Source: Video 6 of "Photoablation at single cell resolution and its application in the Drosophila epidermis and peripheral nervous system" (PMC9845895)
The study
The authors aim a near-infrared femtosecond pulsed laser at chosen single cells in the epidermis and tactile bristles of living Drosophila pupae, then follow the tissue by confocal microscopy. Each developing bristle has a Shaft cell, a Socket cell, a sensory neuron and a sheath glial cell.

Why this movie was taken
It follows one tactile bristle after the laser was aimed at its Shaft cell, at 40 h after puparium formation (780 nm, 70% power, one iteration, circular region about 2.4 µm wide). neur-GAL4 drives both markers in bristle cells: nuclear RFP (UAS-H2B::RFP, magenta) and UAS-Actin::GFP (cyan), described as membrane-localized GFP and showing cell shape. Panels: left, merge; middle, magenta only; right, cyan only. Individual cells are not labelled in the frames. One frame every 5 min, printed clock 0 to 145 min. Scale bar 5 µm.

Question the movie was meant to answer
How do the nuclei and shapes of the targeted cell and of the other bristle cells behave over the hours after the laser shot?

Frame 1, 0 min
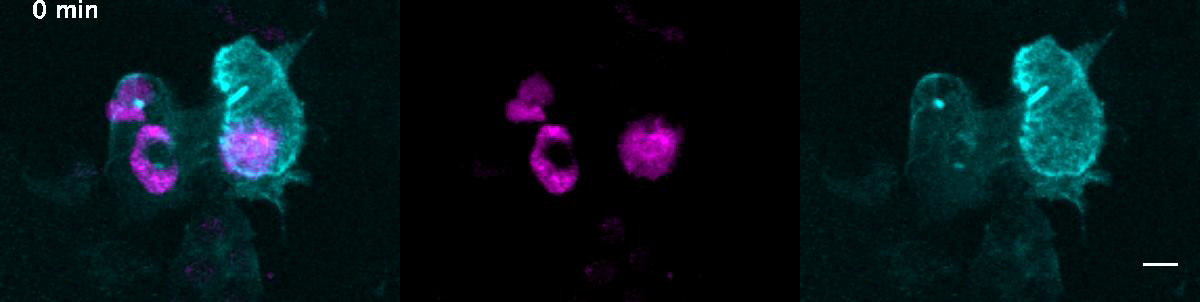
A tactile bristle is a four-cell sense organ descended from one precursor. The Shaft cell becomes polyploid and extends the hair, the Socket cell rings its base, the neuron sends a dendrite to that base, and the sheath glial cell wraps the neuron. The shot tests whether one member can be destroyed in this tightly packed group and how its partners respond.

The damaged Shaft nucleus is the ringed one, a rim of chromatin around a 3.5-4.5 µm void. A before-and-after pair of what appears to be this same bristle (Video S5) shows that nucleus solid and largest, about 12 by 9 µm, then with this void 10 s later, so the void is laser damage. It is now about 11 by 7 µm, so it has probably begun to shrink. In scutellar bristles too the Shaft cell is the more polyploid, about 72C against 24C for the Socket cell [PMC3368872]. A dim Actin::GFP cell body still surrounds it.

The round 9 µm nucleus in the actin-rich cell is then most likely the Socket cell's, and that cell looks intact. The two smaller abutting nuclei are probably neuron and sheath. A short, dense actin rod sits where their faint process reaches the bristle base.

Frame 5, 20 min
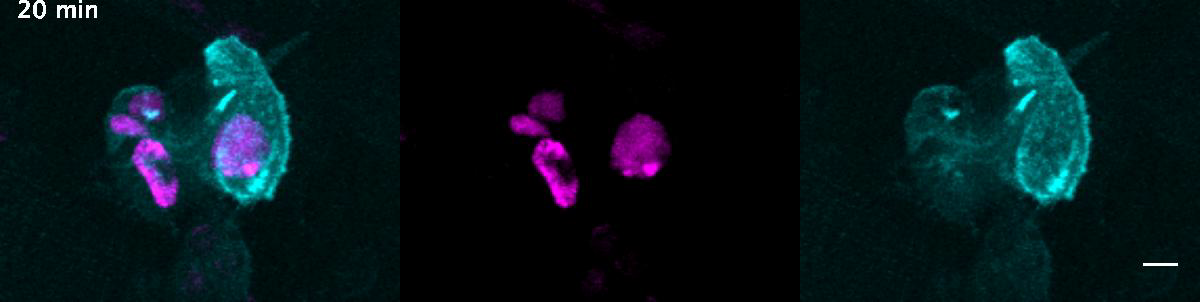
The wounded Shaft nucleus is deforming but keeps its chromatin, so the shot has not burst it open. By 10 min it has narrowed and its void has become a slit. The H2B::RFP image is the same at 0 and 5 min, so the onset cannot be dated more closely. Its outline falls from about 56 to 47 µm² by 20 min and its width from about 7 to 5.5 µm, while its length stays near 11 µm and its total H2B::RFP does not drop. Collapse of the laser cavity or squeezing by neighbours would do this. The dim actin body around it is still present.

The Socket cell is remodelling. It pulls in its lower protrusions between 5 and 10 min and becomes a smoother, longer crescent, probably through cortical contraction or lost adhesion. At 10 and again at 20 min its nucleus moves toward the actin rod and dense actin appears at the vacated pole, returning to rest between. The H2B::RFP gathered at one nuclear edge at 20 min could be early condensation, but its bright foci vary between frames.

A faint actin band now links the neuron-sheath pair to the rod, as expected for a dendrite or its sheath reaching the bristle base.

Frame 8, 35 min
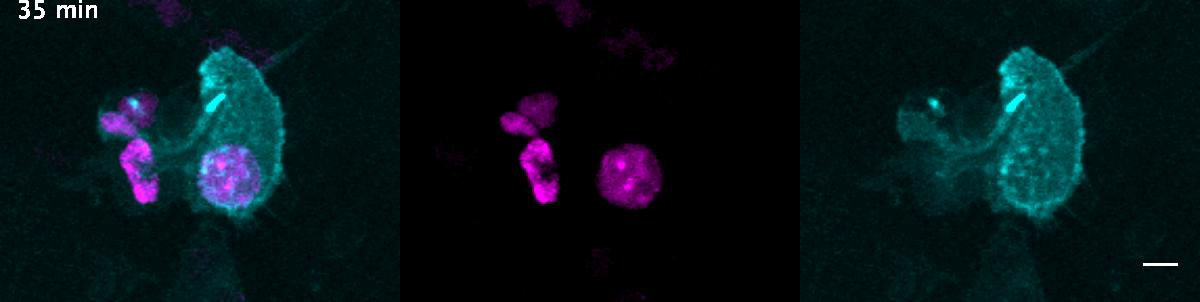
The targeted Shaft cell is losing its body before its nucleus breaks. The dim Actin::GFP beside the damaged nucleus holds to about 25 min, then falls to roughly half by 35 min, as if cytoplasm is withdrawing, leaking or sinking out of the section. The nucleus itself narrows only slightly, to about 5 µm, is waisted at 35 min with its void opening to one side, and keeps its total H2B::RFP.

The Socket cell looks alive and mechanically active. Its nucleus slides about 4 µm away from the actin rod, mostly by 30 min, and rounds up at roughly 9 µm without shrinking. The H2B::RFP crowded at one edge at 20 min gives way to scattered foci, so my early-condensation reading there is not supported. The dense actin pool beside the nucleus disperses by 25 min, and the same pole puts out small flaps and fine protrusions by 30-35 min, which requires working actin turnover.

The rod's fainter stalk curves clearly toward the two smaller nuclei, strengthening the case for a dendrite or sheath process. A straight, thin process leaves the Socket cell's opposite side. It could be the targeted cell's hair shaft emerging through its socket, though nothing here labels it.

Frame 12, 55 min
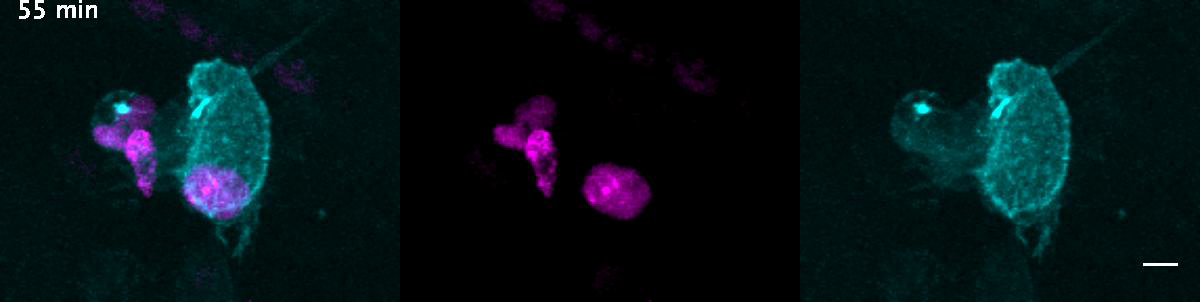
The Shaft cell's body continues to shrink away while its nucleus persists. The dim actin beside the damaged nucleus falls to about a third of its starting level by 45-55 min, and the gap between the neuron-sheath pair and the Socket cell keeps narrowing. The nucleus thins to about 4.5 µm and its far end tapers from 45 min. By 55 min that half is dim and mottled and the void is no longer clear. Chromatin loss would do this, but so would tilting out of the optical section, and one frame cannot separate them. No separate fragments are visible.

The Socket cell stays vigorous. At 40 min it assembles a dense actin patch with fine spikes facing the smaller cells, then loses it by 45 min, a brief burst that could be probing or local contraction. Its nucleus then settles against the far pole and flattens, where ragged protrusions lengthen by 50-55 min.

The rod persists and its stalk reappears toward the smaller nuclei, supporting a dendrite or sheath process. The straight process on the opposite side also persists. It need not belong to the Socket cell, because a shaft grown by the targeted cell would emerge through the socket.

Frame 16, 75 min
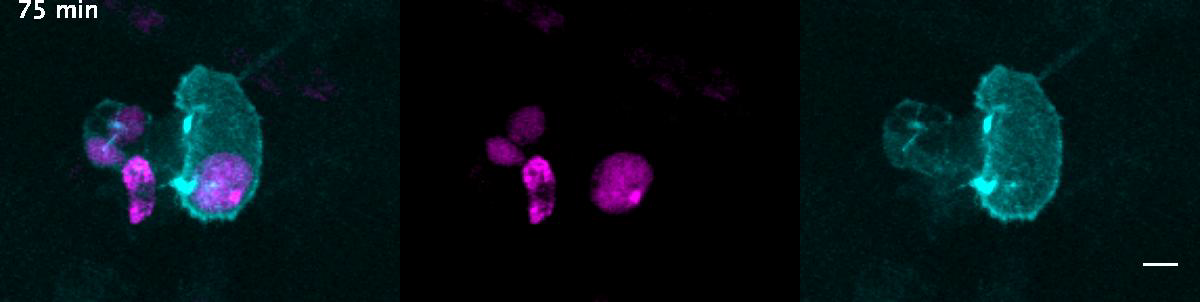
The damaged Shaft nucleus holds out in a plateau. Its tapered, mottled half regains strong H2B::RFP by 60 min, so the dimming at 55 min was probably a tilt out of the section. By 70-75 min the void is clear again inside a nucleus about 10 µm long and 5 µm wide. The cell around it fares worse: its dim actin is now only slightly above background, so nucleus and cytoplasm are failing at different speeds.

The Socket cell keeps relocating its actin assembly. It builds a dense, spiky patch at the pole by its nucleus at 60 min, loses it by 65 min, then forms another at 75 min on the side facing the smaller cells. At 60 min its nucleus also jumps about 4 µm toward the actin rod, then moves part of the way back by 65, so contraction or tilting of this cell accompanies the patch. Local probing is also possible. Its nucleus stays about 9 µm across, and its H2B::RFP foci merge toward one bright edge spot.

The neuron and sheath nuclei separate slightly and stay intact, and a thin straight actin strand crosses their region at 75 min. No cell has fragmented.

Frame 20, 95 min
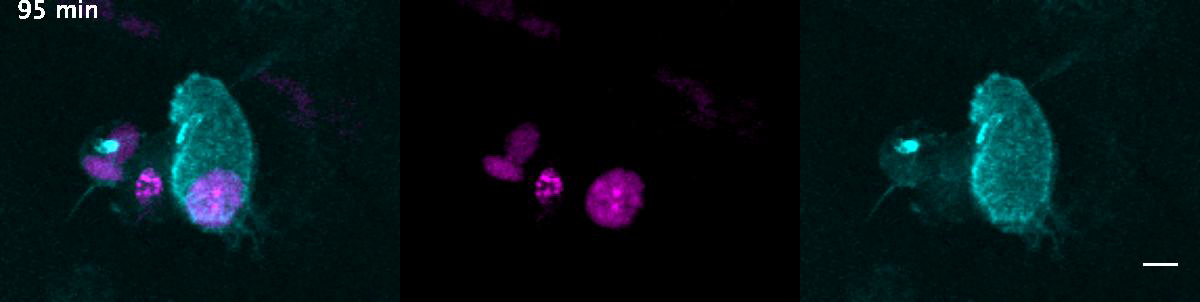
The damaged Shaft nucleus now starts to lose its chromatin signal for good. H2B::RFP in the far half turns mottled at 80 min, nearly vanishes at 85, partly returns at 90, then fades almost completely by 95, leaving a granular cap about 5 µm long from a nucleus 10 µm long. Its total H2B::RFP falls by roughly 60% between 75 and 95 min while the neuron and sheath nuclei keep theirs, so bleaching or a general focus change is unlikely. Chromatin breakdown explains this best, although the 90-min return shows that tilting adds to it.

The Socket cell looks healthy. Its spiky patch is gone by 80 min, a short actin bar lies over its nucleus at 85, its pole grows fine protrusions by 95, and its bright H2B::RFP edge spot gives way to more central foci, arguing against progressive condensation. The rod sits beside a hooked actin fold in this cell, as if it were wrapping the bristle base.

The paired smaller nuclei remain intact. Actin brightens beside them at 85 and 95 min, and a thin process about 5 µm long extends from their cell region at 90 and is still there at 95, possibly an axon or filopodium.

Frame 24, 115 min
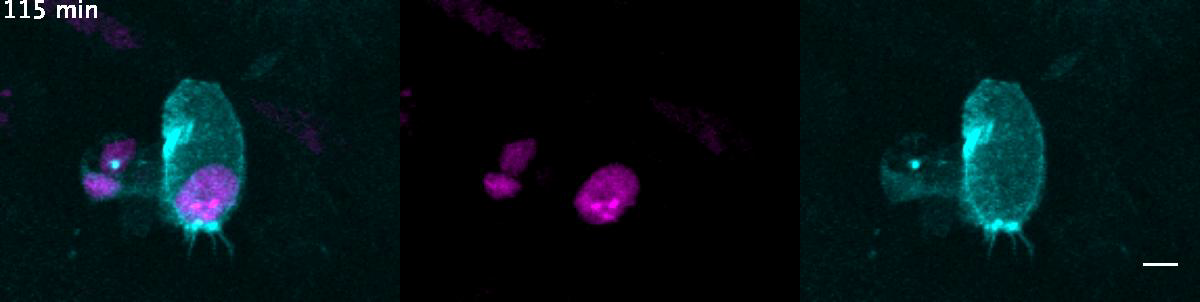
The Shaft nucleus breaks up and disappears. At 95-100 min its H2B::RFP is packed into coarse clumps with dark gaps. By 105 min only a remnant about 4-5 µm across is left, made of separate clumps, and at 110 little of that remains. At 115 only a very faint haze lies between the survivors. The other three nuclei keep their brightness and size, so a general focus shift is unlikely. Fragmentation as in apoptosis fits, but nothing here reports caspases, and the final loss could be degradation or the remnant sinking out of the section.

The straight process beyond the Socket cell changes at the same time. It is barely joined to that cell at 95 min and stands as a separate, fading streak from 100 min. That would fit the dying cell's shaft being cut off from its base, although the Socket cell could also be drawing away from an unrelated process.

The Socket cell remains intact. Its actin fold facing the lost nucleus thickens by 110-115 min, and at 115 a dense patch with straight spikes forms beside its nucleus.

The neuron and sheath nuclei persist without clumping. Their thin process shows again at 105 min but not at 110-115.

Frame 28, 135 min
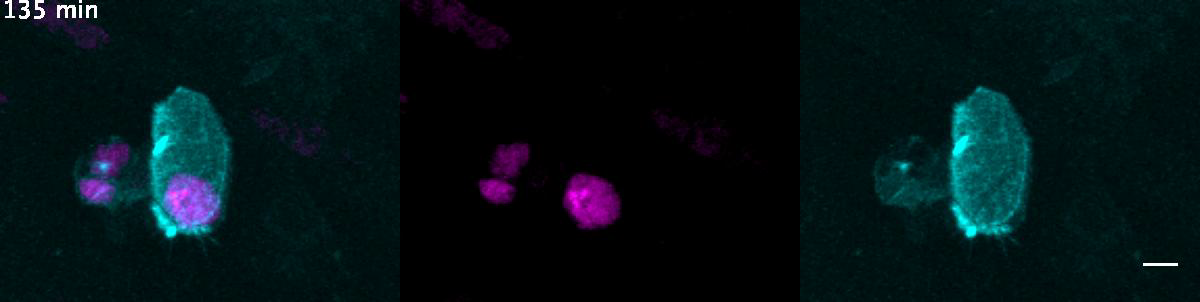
The Shaft cell's loss now looks lasting, while its three partners survive. No nucleus reappears where it was and only a very faint H2B::RFP haze persists, so a brief tilt out of the section is less likely. Degradation or lasting displacement in depth both remain possible, and no compact corpse or engulfment is visible. Thin, faint actin strands cross the vacated space between the neuron-sheath pair and the Socket cell, so the survivors may still be linked there.

The Socket cell keeps its shape and an intact nucleus about 8-9 µm wide. Its bright chromatin foci stay at the outer edge through 130 min, then lie on the inner side by 135, which argues against progressive condensation. Its spiky actin patch is absent at 120, compact with radiating filopodia at 125, absent at 130 and back at 135. Each time it appears the nucleus sits nearly 2 µm closer to the bristle base, and each time it is gone the nucleus overhangs the sharp cortex. The paired nuclei show no such alternation, so this one cell is probably contracting or tilting. The hooked fold narrows to a short wedge.

The neuron and sheath nuclei stay smooth and paired. The actin between them elongates at 120 min, then returns to a spot, consistent with a dendrite or sheath process seen at varying depth.

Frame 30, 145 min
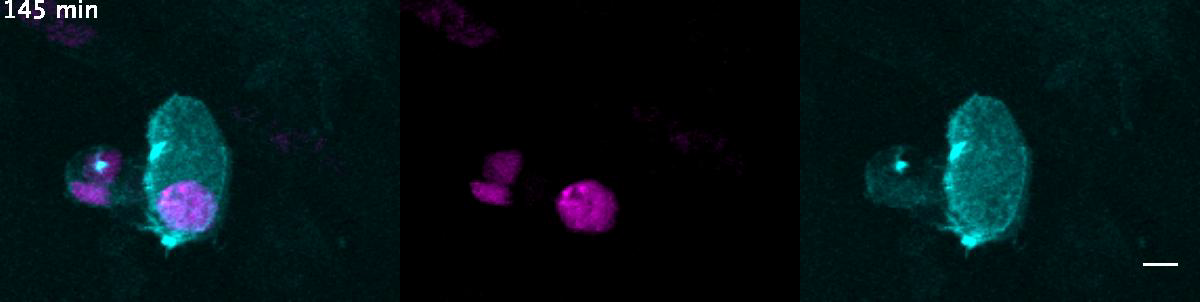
The bristle ends the movie with three clear nuclei of its original four. The Shaft nucleus has not returned in the 30 min since it vanished, which fits lasting loss of the targeted cell, most likely by death. A barely detectable H2B::RFP haze lies between the survivors, and no compact corpse or engulfing cell is visible, so how the remains are cleared stays open.

The survivors have drawn together. The neuron-sheath pair started about 15 µm from the actin at the bristle base and now lies about 9 µm from it, as if filling the space the Shaft cell left. The detached streak stays behind, roughly 5 µm from the Socket cell, and has faded further.

The Socket cell keeps its outline, its actin wedge and a round nucleus of 8-9 µm with scattered chromatin foci, so it shows no sign of dying. Its basal actin patch disappears at 140 min, when the nucleus overhangs the sharp cortex, and returns at 145 with fine protrusions toward the smaller cells. The actin spot beside the pair also dims and returns, but across the movie the two do not keep step, so a shared depth shift does not explain the patches.

Lasting nuclear loss therefore appears confined to one cell over 145 min; whether the survivors still function is untested.

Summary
A tactile bristle is a mechanosensory organ of four sister cells: Shaft and Socket build the external hair and its base, while a neuron, wrapped by a sheath glial cell, detects deflection. Here the Shaft cell is lost and three cells survive. Its ringed nucleus surrounds a laser-made void: in Video S5, apparently the same bristle, this nucleus is solid before the shot and holed 10 s later. It narrows from about 7 to 5 µm by 35 min, while the dim Actin::GFP body around it withdraws between about 25 and 45 min. The nucleus stays about 10 µm long to 75 min. Then its H2B::RFP drops, breaks into clumps by 95-105 min and is reduced to a faint haze from 115 to 145.

The actin-rich cell, probably the Socket cell, retracts its early protrusions, becomes a smooth oval and keeps a nucleus of 8-9 µm. Spiky actin patches come and go, tied to movements of its own nucleus. The paired nuclei, presumably neuron and sheath, stay intact, and the pair closes from about 15 to 9 µm from the actin at the bristle base.

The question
The movie answers most of it. For nuclei, the targeted one shrinks early, holds its chromatin to about 75 min, breaks up at 80-110 and does not return, while the other three remain without lasting condensation. Death is most likely, although displacement in depth is not excluded for the last remnant: another shot bristle nucleus (Video S8) fades at 50 min, is back at 55-60, and is gone soon after.

For shapes, the targeted cell's faint outline shrinks away before its nucleus fragments, the presumed Socket cell rounds into an oval, and the survivors draw closer. Socket, neuron and sheath identities are inferred. Without a time-lapse of an unablated bristle, the laser's role in the survivors' shape changes is unproven.

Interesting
First, nucleus and cytoplasm fail at different speeds: the actin body fades by 45 min, but chromatin clumps only after 80 min. This argues against immediate nuclear rupture, but does not show whether death is regulated or a slow necrosis. I am moderately confident in the order, less in the mechanism. A caspase reporter, a membrane-integrity dye and p35 expression, with full z-stacks, would test it.

Second, a straight process beyond the presumed Socket cell is attached until about 90 min, then stands as a separate, fading streak from 100 min, as the Shaft nucleus breaks up. It could be the dying cell's shaft cut off from its base, or an unrelated process left behind as the Socket cell moves away. Confidence is low. A Shaft-specific membrane marker would settle it.

Third, the Socket cell's basal actin patches coincide with its nucleus shifting toward the bristle base, most regularly every 10 min from 115 min, while the neighbours do not follow. This could be contraction, probing of the vacated space, or tilting of this one cell. With one image per 5 min the true rhythm may be faster. Confidence is low. Faster volumetric imaging of ablated and control bristles, with a myosin reporter and a corpse-engulfment reporter, would distinguish them.

